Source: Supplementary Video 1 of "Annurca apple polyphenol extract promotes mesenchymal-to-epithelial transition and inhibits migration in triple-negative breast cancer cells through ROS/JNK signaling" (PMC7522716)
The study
The authors scratch confluent monolayers of human triple-negative breast cancer cell lines with a pipette tip, film them live with or without APE, and test whether the extract affects cell migration and cell phenotype, and whether ROS/JNK signalling is involved.

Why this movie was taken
It is the untreated control for the MDA-MB-231 series (mesenchymal-like, described as highly aggressive and invasive); companion movies show the same line with 100, 200 or 300 µM catechin equivalent APE. Single panel, phase contrast, 5x objective, monochrome, no fluorescent marker. Cells were kept at 37 °C and 5% CO2 in serum-containing medium. At the start the cell-free scratch runs top to bottom between two cell sheets. Frames are 20 min apart; the printed clock runs from 00:00 to 28:00 h:min. Scale bar 200 µm. The authors measure the cell-free area over time, normalised to its starting value.

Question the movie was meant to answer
Without treatment, how do the cells bordering the scratch behave, and does the cell-free area change over time, and if so at what rate?

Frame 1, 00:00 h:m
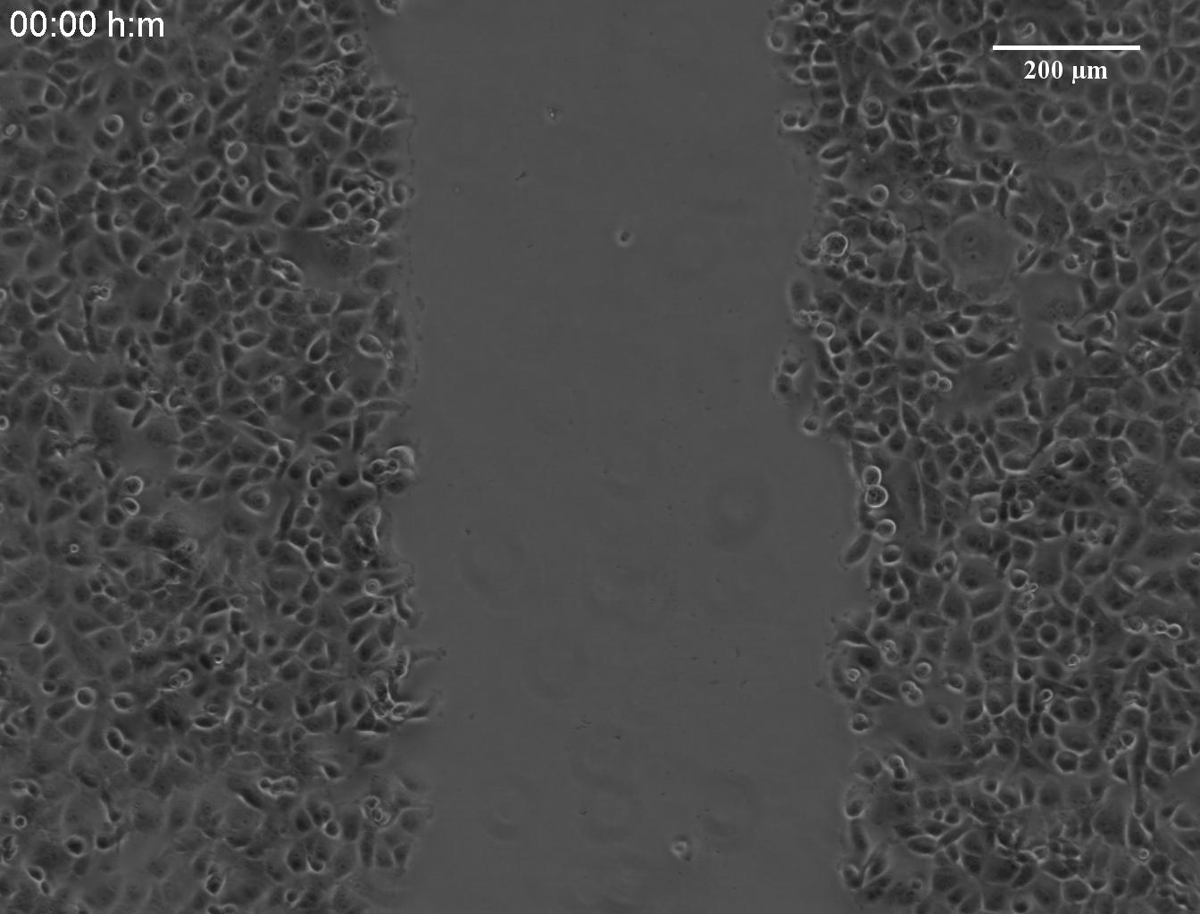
MDA-MB-231 cells are mesenchymal-like breast cancer cells. From other work, they carry little E-cadherin, so they make weak junctions and tend to migrate as loosely attached individuals rather than as a tight sheet. They move by pushing out actin-driven, Arp2/3-dependent lamellipodia, gripping the substrate through integrins, and pulling up the rear with myosin. In a crowded monolayer, neighbours block most protrusion. Scratching removes that constraint on one side, giving border cells a free edge and therefore a direction, while serum supplies growth factors that support both motility and division. This untreated control asks how fast that response reclaims the gap, setting the baseline for the extract; division could also contribute to closure over 28 h.

Here the cells have just been wounded and have hardly begun to respond. Both sheets are packed, mostly polygonal cells, with a few very large, flat ones among them, possibly polyploid. The gap, roughly 500–600 µm wide, holds almost no cells. Most border cells are compact, without broad lamellipodia, though a few on one margin already extend short processes. Rounded, phase-bright cells along the edges are probably damaged or partly detached by the tip; those deeper in the sheets could equally be in mitosis or dying.

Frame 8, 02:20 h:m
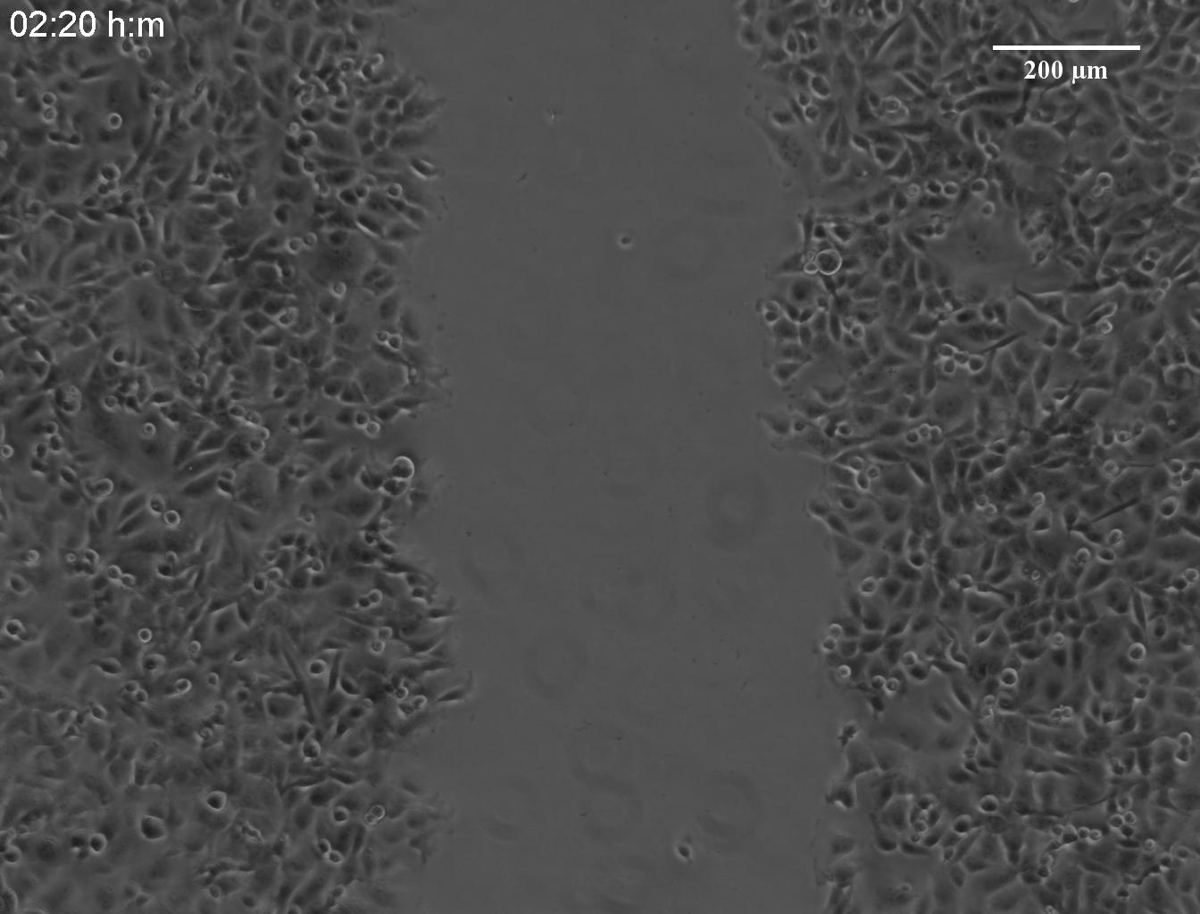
The border cells have switched from recovering to migrating, and both sheets are now advancing into the gap. Against debris that stays put on the cell-free surface, each margin has moved roughly 20–40 µm, so the gap has lost about a tenth of its width. That is on the order of 10–15 µm/h per side.

The once fairly straight borders have become ragged. Border cells stretch into tapered or fan-shaped forms pointing into the space, probably Rac-driven lamellipodia on new adhesions, and some lead their neighbours, as expected where junctions are weak. The front is still largely continuous, with no cells fully detached into the gap.

Behind it, many cells have changed from polygonal to spindle-shaped, so motility is probably not confined to the first row. Paired, rounded phase-bright cells are conspicuous in both sheets; some are probably dividing, though focus shifts make counts unreliable. Such early closure is more likely due to spreading and crawling than to proliferation.

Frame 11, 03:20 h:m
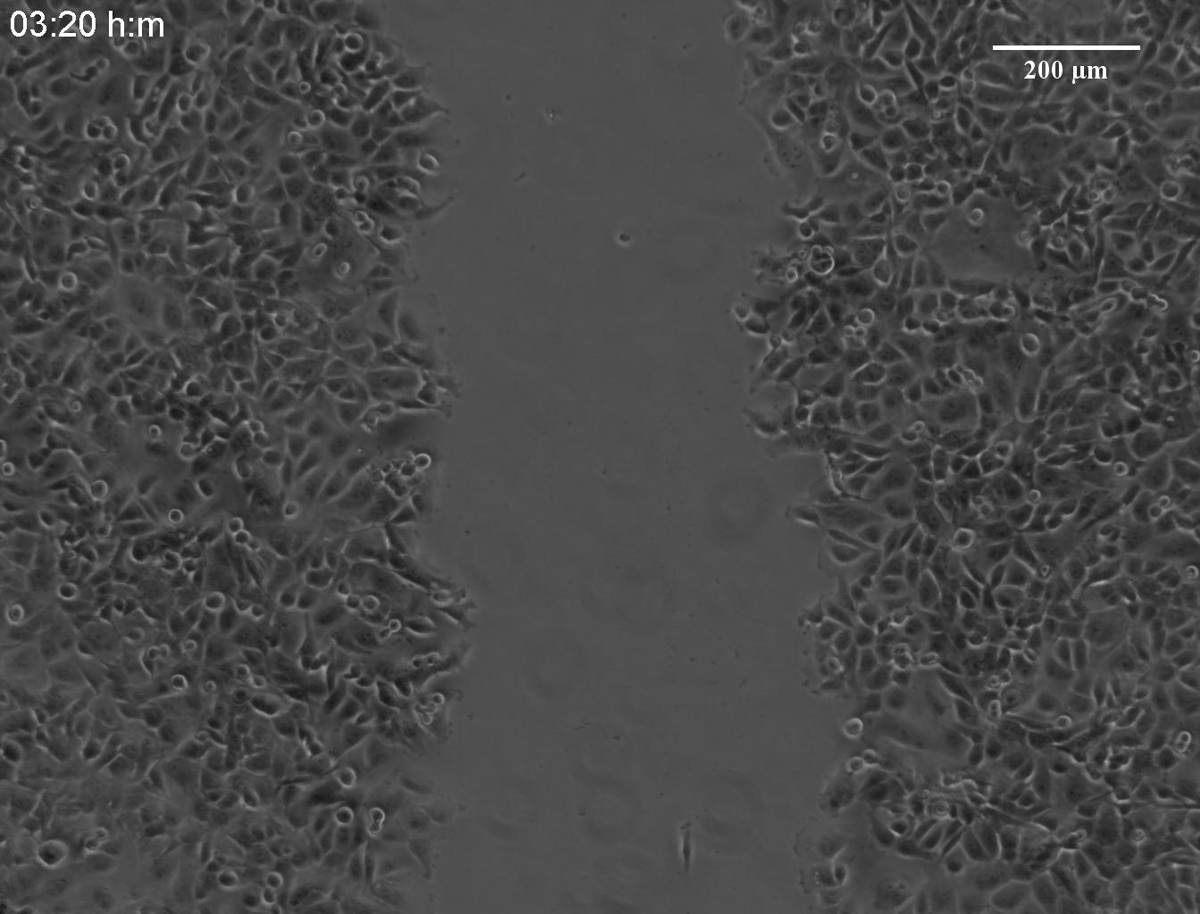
Both sheets keep closing the gap, but unevenly. One margin has advanced about 20–40 µm in most places over this hour, while the opposite one has gained roughly 10–20 µm. The faster side now exceeds the 10–15 µm/h estimated earlier, so border cells have probably settled into active crawling after a lag. Its leading cells stretch toward the gap and move forward in fairly steady steps rather than bursts, consistent with repeated protrusion and adhesion. Several cells move out together, still touching their neighbours, so the weak junctions have not yet let individuals break away.

In the gap, a previously compact, phase-bright body has become a spindle about 60 µm long without moving far. It is probably a surviving cell attaching and spreading, so it is not debris and did not leave the front.

At the slower margin, a rounded cluster has become several small bright bodies; clustered rounded cells or blebbing death could explain this, and division is not established.

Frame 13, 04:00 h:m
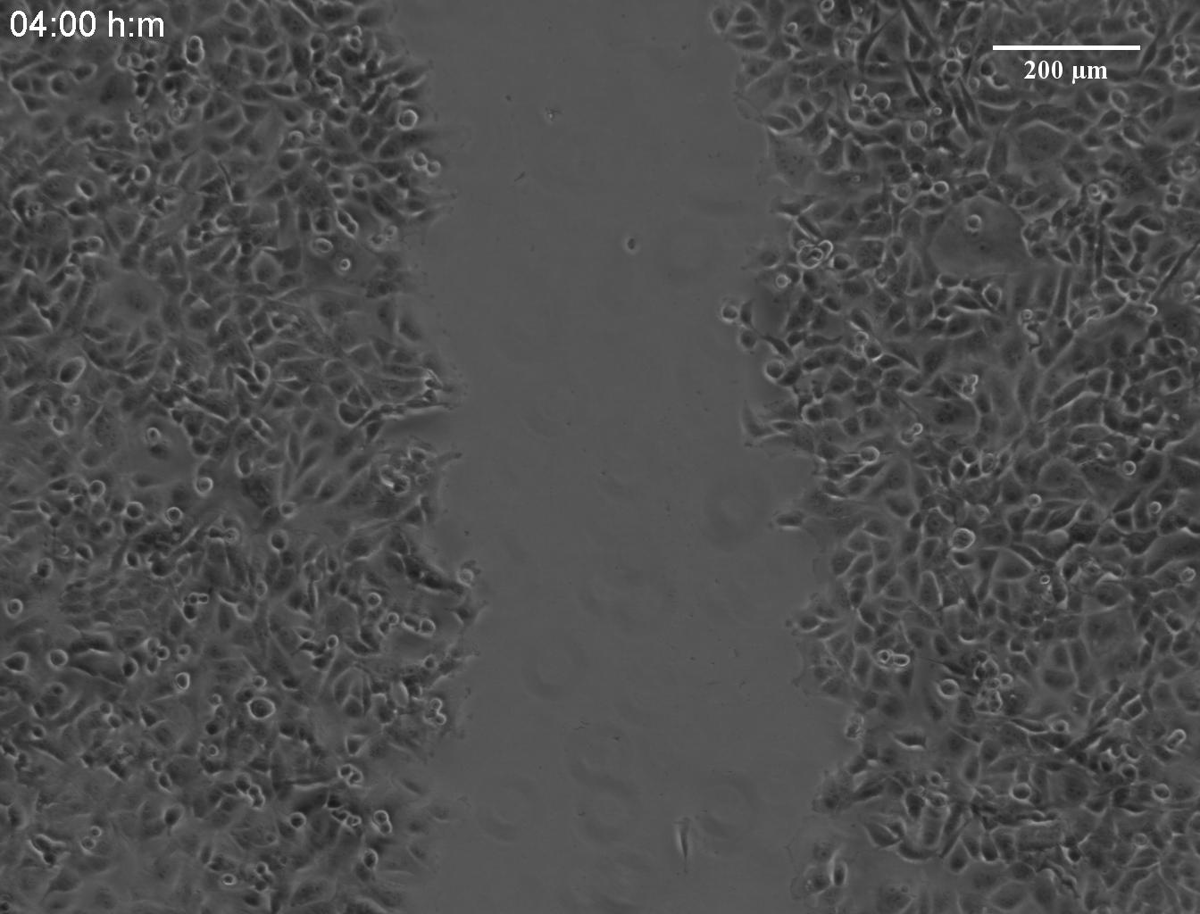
Both sheets keep crawling inward, but the two fronts behave less evenly than a single rate suggests. Relative to fixed debris in the gap, many tips on one margin advance about 15–25 µm in these 40 minutes, while the opposite margin mostly gains 0–15 µm, with some tips stalled or pulled back. Such local pauses probably reflect lamellipodia that fail to form lasting adhesions.

On the more active margin, the front is loosening. A few border cells move ahead of the packed cells behind them, leaving thinly covered space at their rear. One elongated cell draws its body up into a compact form at the tip of its protrusion, probably by myosin-driven contraction. None is clearly detached.

The spindle-shaped cell in the gap stays spread but barely moves, so attachment alone has not produced sustained migration. The rounded cluster near the front changes from a nearly circular outline to several lobes; this could be division, blebbing or piled-up cells.

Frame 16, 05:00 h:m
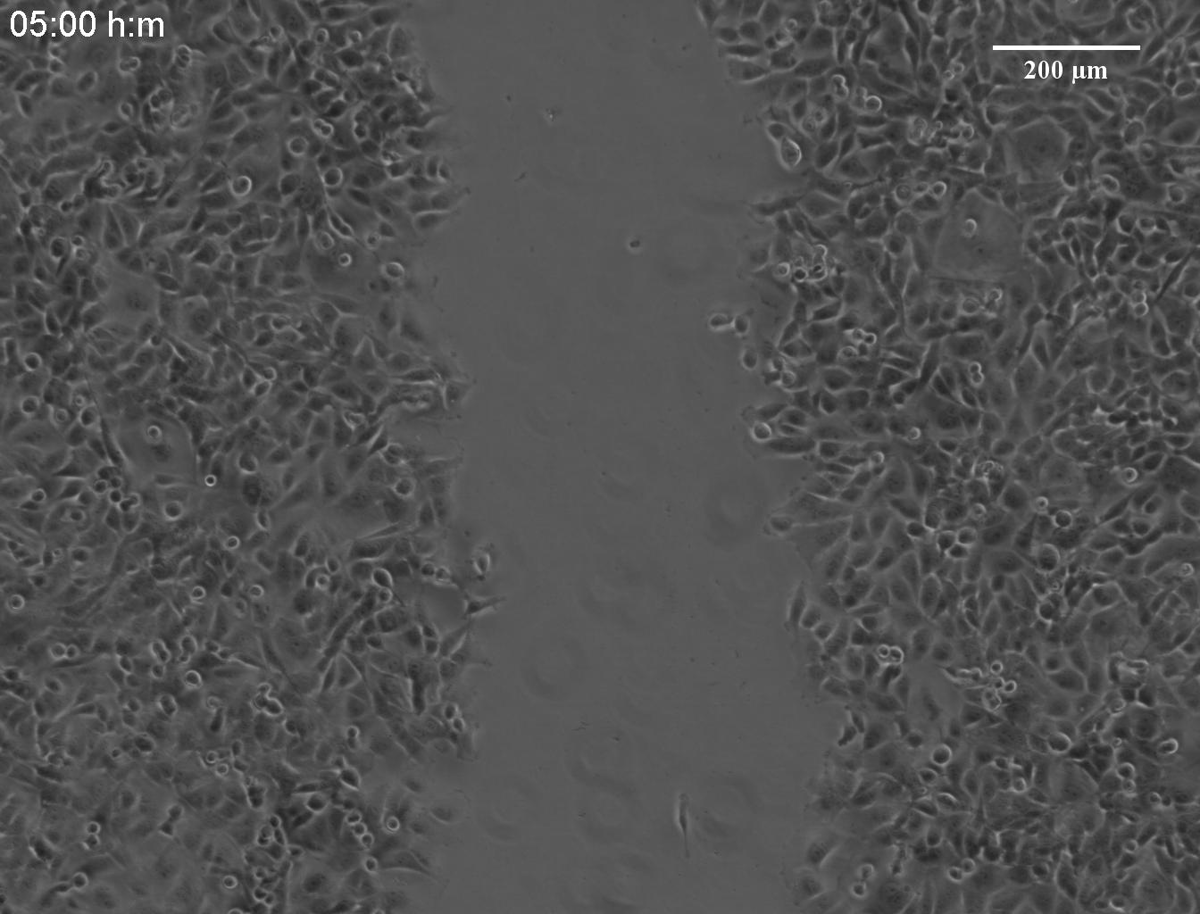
Both sheets are still crawling into the gap without clearly accelerating: each front gains about 10 µm on average over this hour, with local gains of 0–25 µm, so pauses remain local. The weak junctions now show. On the uneven front of the sheet containing the largest flat cell, three rounded border cells stand some 40 µm clear of the sheet with bare surface behind them, so individuals can come loose, either by crawling out or because the cells behind pull back. Elsewhere on that front one tip barely advances, yet cells behind it become tapered toward the gap, which suggests that followers polarise too, probably guided by traction or newly freed space.

Some stalls may reflect a cell's switch out of crawling. Another pointed border cell on that front appears to round up in the last 20 minutes, from either mitotic entry or retraction. Deeper in the same sheet, a large round cell holds its shape, then gives way to two or three smaller bodies, a sequence that favours division.

The spindle-shaped cell in the gap lengthens and shifts about 20–25 µm along the gap, toward neither sheet. It is motile after all, but lacks the direction that crowding gives border cells.

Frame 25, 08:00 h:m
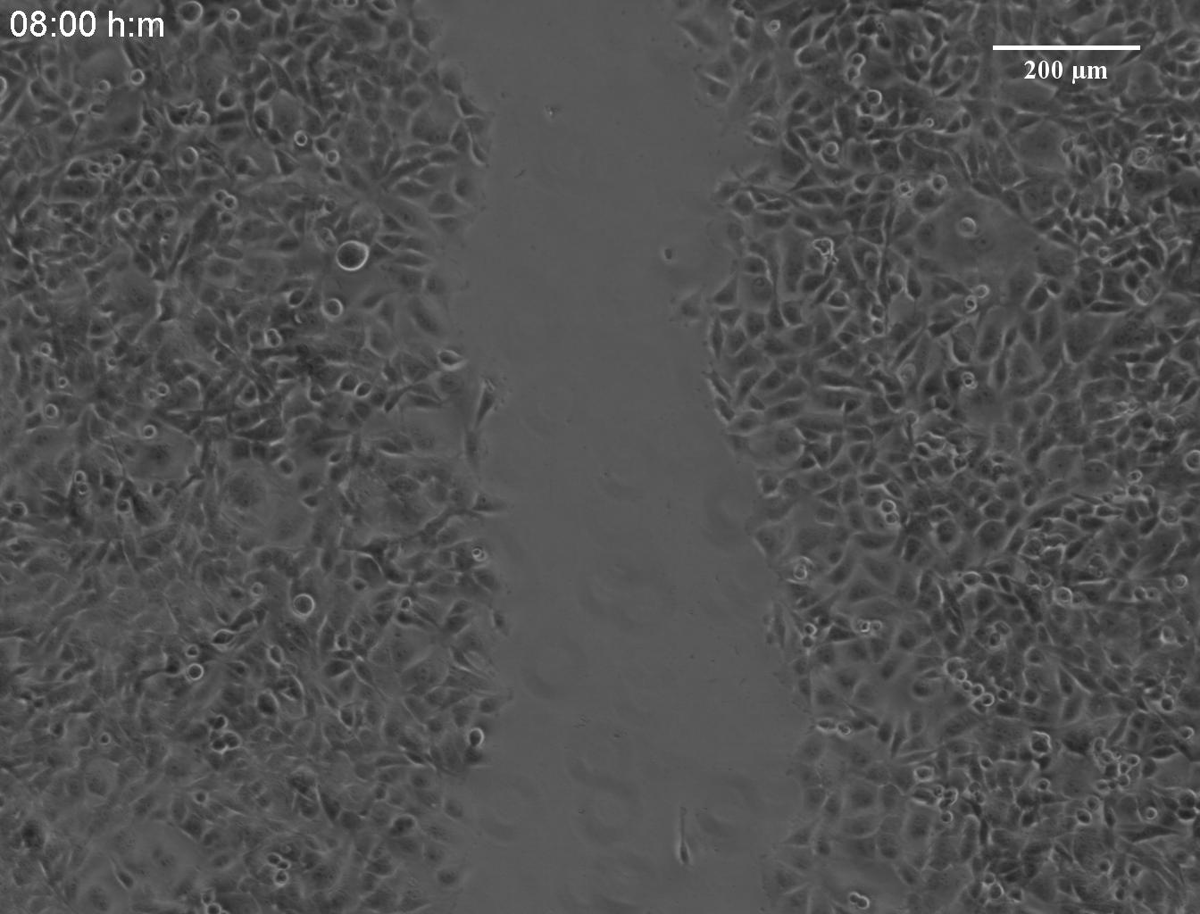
Both sheets keep invading at a nearly steady pace, with local differences. Typical gains are about 25–50 µm per front over these 3 h, again roughly 10–15 µm/h per side. The front nearest the very large flat cell gains up to about 80 µm where it bulges. There, the rounded cells that stood free at 05:00 flatten into pointed tips by 05:20–06:00, so they were viable, and broad followers close up behind them by about 07:00. The sheet recaptures its breakaways rather than losing them.

Proliferation appears at the edge: on the opposite front, a star-shaped leader rounds up by 05:20, is a doublet by 06:00 and respreads as two cells by 06:20, very probably a division that costs the front only about an hour of crawling there.

Deeper in that sheet, a large cell contracts into a dark, star-shaped body around 07:00, then stays round, about 40 µm across, from 07:20 to 08:00. Mitotic entry by an oversized, possibly polyploid cell fits, but no division is visible and death is possible.

The lobed cluster near the bulge persists, then shrinks, favouring dying or piled-up cells. The isolated gap cell shortens and re-extends, its body shifting only a few tens of micrometres along the gap.

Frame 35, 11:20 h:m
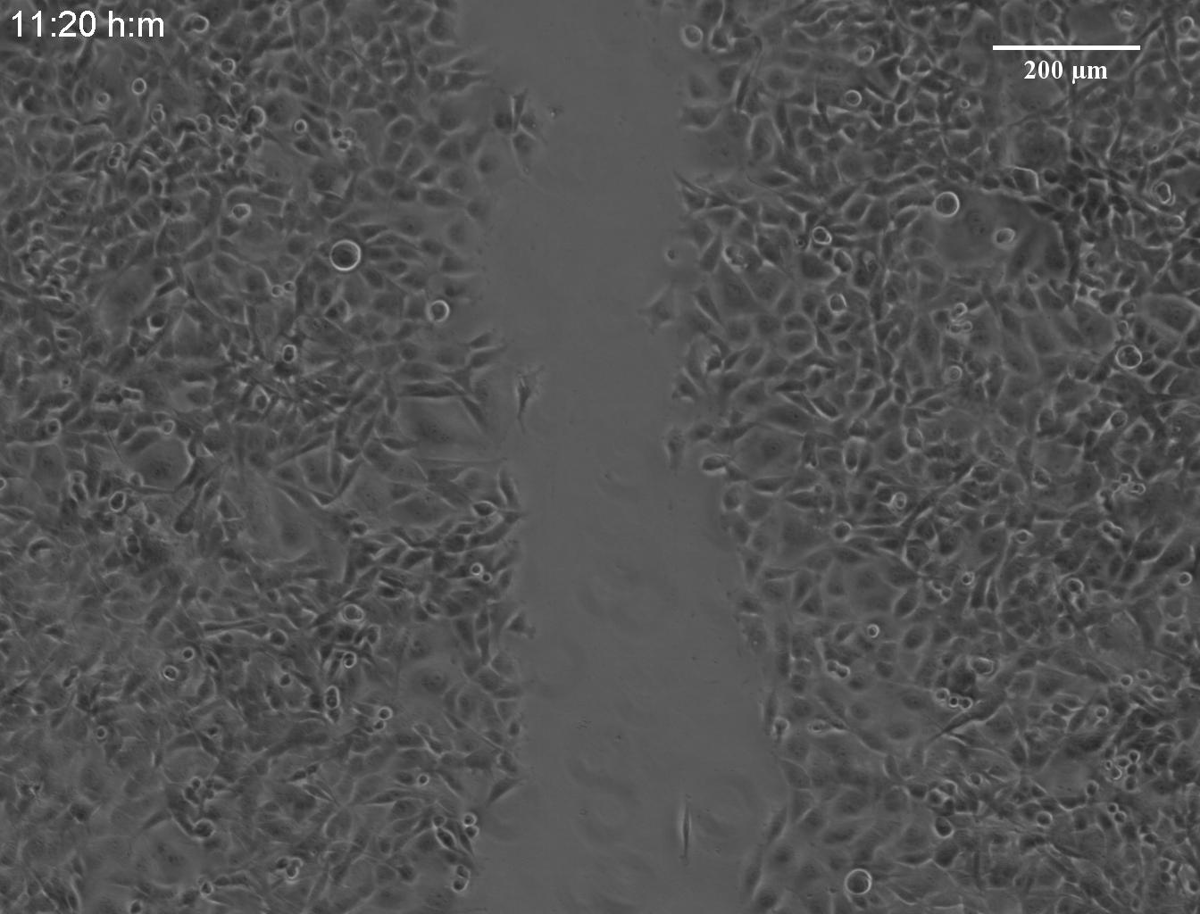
Both sheets keep invading at an almost constant pace. Most of each front gains about 30–65 µm in 3 h 20 min, again near 10–15 µm/h per side, though a recessed stretch on one margin barely moves. The gap now averages about 280–290 µm, roughly half its starting width, and runs from about 200 µm where the fronts are closest to about 380 µm; movement has not noticeably slowed. Behind the fronts the cells stay largely contiguous and many are broad, so followers are probably supplying the advance by spreading as well as crawling.

The weak cell contacts show again: opposite the bulge, a slender border cell stands free ahead of its sheet, and a small group farther along the same margin is barely connected. As with the cells that stood free at 05:00, these leaders are few.

The large cell that rounded by 07:20 is still round after about 4 h, without dividing. That is long for a normal mitosis, so checkpoint delay or death is now more likely. Other large cells round up in both sheets, possibly to divide, but no division outcome is clear. The isolated gap cell remains a thin spindle with little net movement.

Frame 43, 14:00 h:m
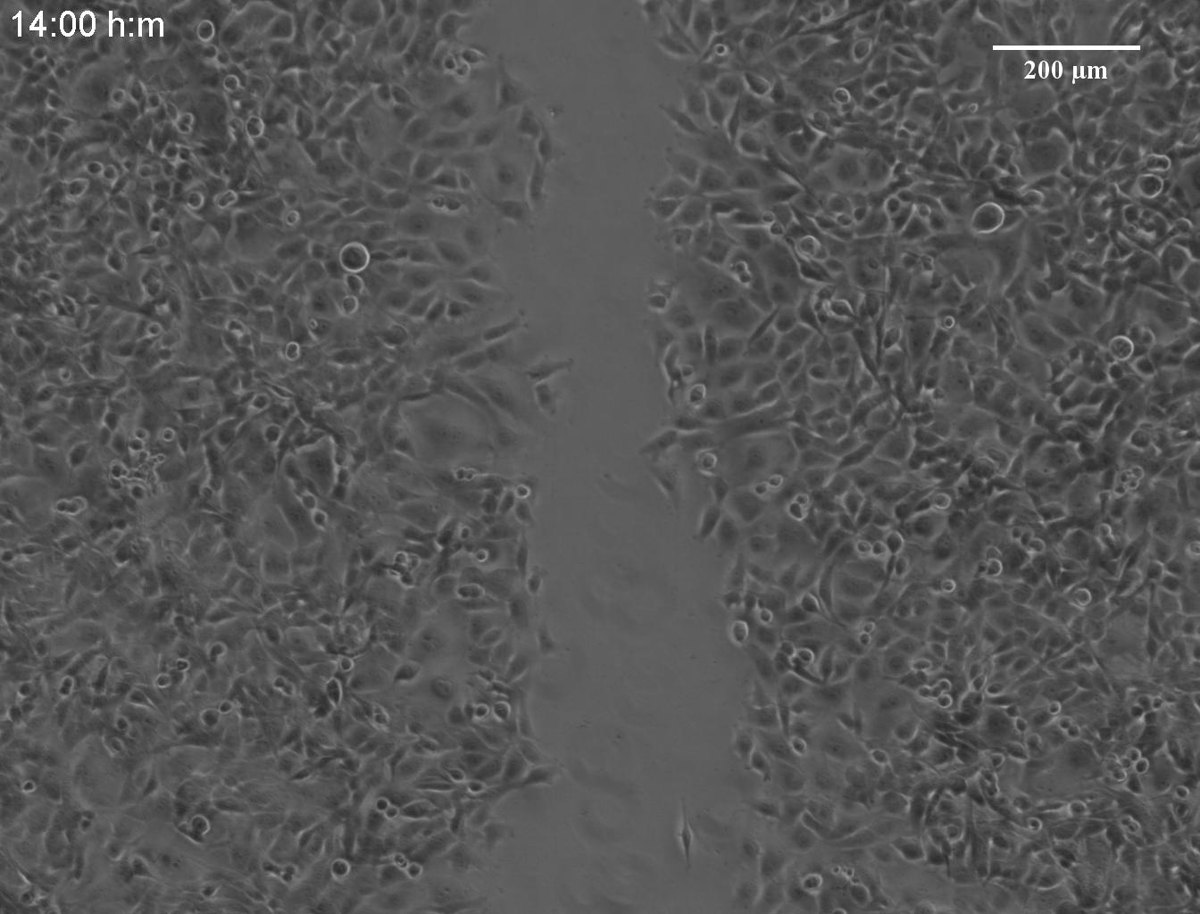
Both sheets keep invading at much the same pace: most stretches gain about 20–50 µm in 2 h 40 min, or 8–18 µm/h per side. The gap is down to roughly 120–310 µm, narrowest opposite the bulge, and closure has not clearly slowed.

Proliferation again contributes at the edge. The slender cell standing ahead of its sheet rounds up by 11:40, is a doublet by 12:00, then respreads as two adjacent cells, both still at the front. This favours division over detachment or death; like the leader that divided around 06:00, the probable daughters quickly regain a crawling shape, though migration still accounts for most closure.

Deeper in the other sheet, the very large flat cell contracts into a dark, angular body around 13:00, and a round cell about 40 µm across sits there by 14:00. This is probably the same cell, entering mitosis or retracting; no division is visible. The earlier large rounded cell remains undivided after almost 7 h, strengthening the case for arrest or death. The isolated spindle still lacks net migration.

